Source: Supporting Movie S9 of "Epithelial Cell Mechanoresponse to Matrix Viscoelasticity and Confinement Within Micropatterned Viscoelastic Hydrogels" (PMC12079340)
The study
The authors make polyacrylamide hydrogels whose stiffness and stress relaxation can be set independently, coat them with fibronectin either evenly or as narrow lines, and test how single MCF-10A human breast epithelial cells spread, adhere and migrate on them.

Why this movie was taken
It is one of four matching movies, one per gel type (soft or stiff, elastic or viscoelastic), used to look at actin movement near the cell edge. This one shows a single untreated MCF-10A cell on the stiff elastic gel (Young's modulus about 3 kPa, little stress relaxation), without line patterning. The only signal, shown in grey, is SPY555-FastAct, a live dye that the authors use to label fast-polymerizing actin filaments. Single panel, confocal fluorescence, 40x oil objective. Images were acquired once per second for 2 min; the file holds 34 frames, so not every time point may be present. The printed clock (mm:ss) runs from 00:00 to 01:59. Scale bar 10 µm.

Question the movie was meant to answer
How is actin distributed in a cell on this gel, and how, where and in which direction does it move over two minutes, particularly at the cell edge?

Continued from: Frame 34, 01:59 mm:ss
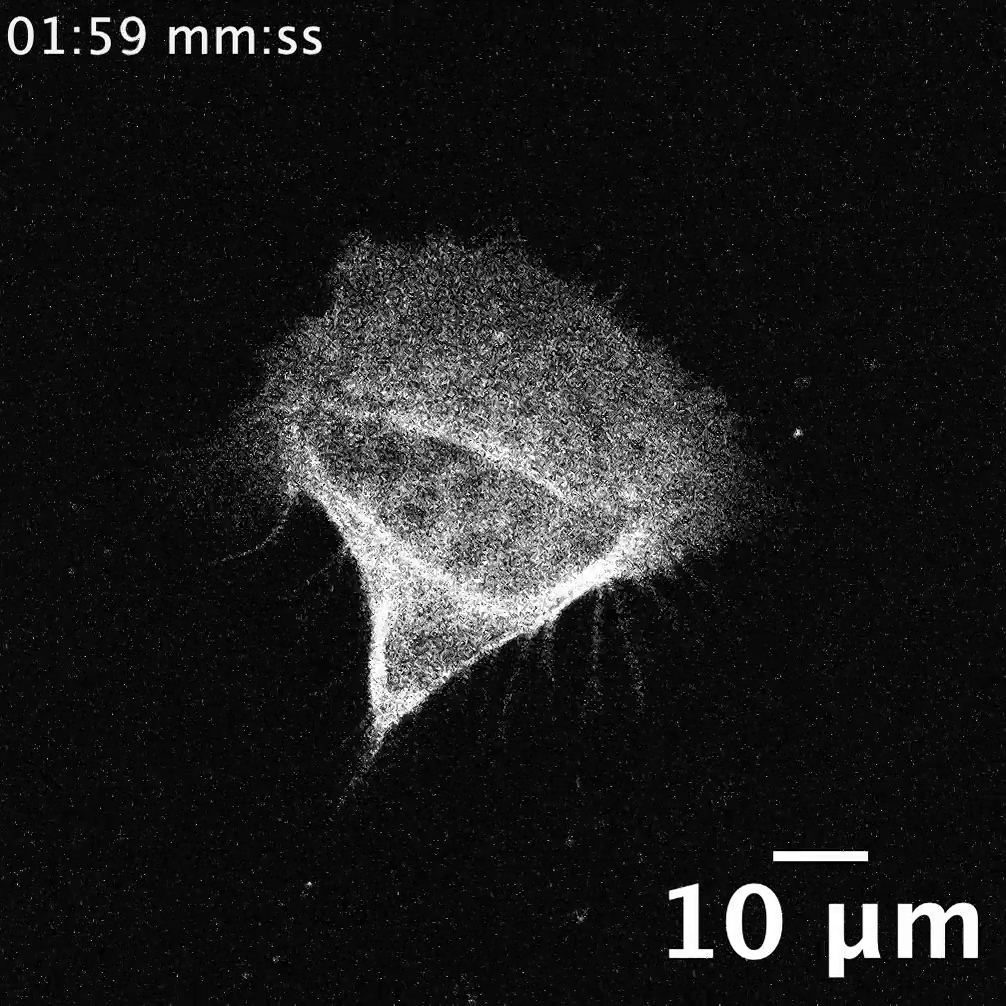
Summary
This MCF-10A cell pulls in its rear through bundled actin while shifting protrusion to its sides. SPY555-FastAct is strongest in two concave flank bundles that meet at the tail, while the broad front holds dimmer actin. The tail tip travels about 10 µm toward the body over two minutes without a clear pause, at roughly 4 µm/min until 00:54 and 6 µm/min afterwards. Its rounded knob becomes a wedge by 00:38, then an angular junction trailing a frayed stalk from 01:13. The bundles stay bright throughout, so myosin II contraction against gradually yielding adhesions is the likeliest cause, though neither is labelled.

The spot at the tether's old end never follows the tail. It creeps about 1 µm away from the cell and stops by about 01:31, while distant spots stay still, so the gel under the tail probably springs back as its load falls.

The front flattens: its apex withdraws about 3 µm, one shoulder advances about 4 µm by 01:13 and then holds, and faint actin spreads outward at both lateral corners. The cell body and the arc at its front border move 1.5-3 µm frontward.

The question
The movie answers this largely. Actin is dense in the flank bundles and tail and weaker in the sheet, with an inner arc between them (all frames). Rear-edge actin moves toward the body throughout. At the front, edge behaviour differs by place: the apex recedes, the shoulder advances (00:00-01:13), and the lateral corners extend, from the first half minute on the shoulder side and mainly after 01:13 opposite. Inside the sheet, actin near both lateral edges drifts inward at about 1-2 µm/min, including a curved band clearest from 00:30 to 01:13. This resembles centripetal arc flow known from other migrating cells (PMC4714978), though overall narrowing of the cell could contribute. Flow behind the central front is unresolved. One cell on one gel cannot show that elasticity or stiffness causes this pattern; the matching movies are needed.

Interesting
1. The front apex withdraws while both lateral corners extend as faint, soft-edged veils, by about 6-7 µm on the shoulder side and 4-5 µm opposite. Fixed spots stay sharp, so a focus shift is unlikely. The cell may be redirecting protrusion sideways, or flattening there as it contracts lengthwise. Confidence is high for the apex and moderate to high for the corners. Longer imaging with membrane and Rac activity reporters would test this.

2. Spots near the tail move outward by 0.8-1.1 µm as the tail leaves, and one beside the corner away from the shoulder moves about 0.7 µm toward the front and the cell. If they sit on the gel, they report rear traction being released and traction near that corner rising, since gel displacement is what traction measurements read (PMC7334032). Confidence is high for the movement and moderate for the cause. Embedded beads would test it.

3. The inner arc sharpens and moves 2-3 µm frontward, bordering a dark oval, probably the cell body, which itself advances about 1.5 µm. Arcs formed behind a front usually flow the other way, so this one is more likely the body's front border pushed forward by rear contraction. Confidence is high for the movement and moderate for the explanation. Z-stacks with nuclear and myosin II labels, with and without blebbistatin, would separate these.

4. A small actin-rich punctum in the sheet drifts steadily about 3 µm, mostly sideways, somewhat more than the actin around it. It could be carried by cortical flow or be a moving vesicle with actin. Confidence is high for the movement and low for its identity. Speckle microscopy plus an endosomal marker would help.

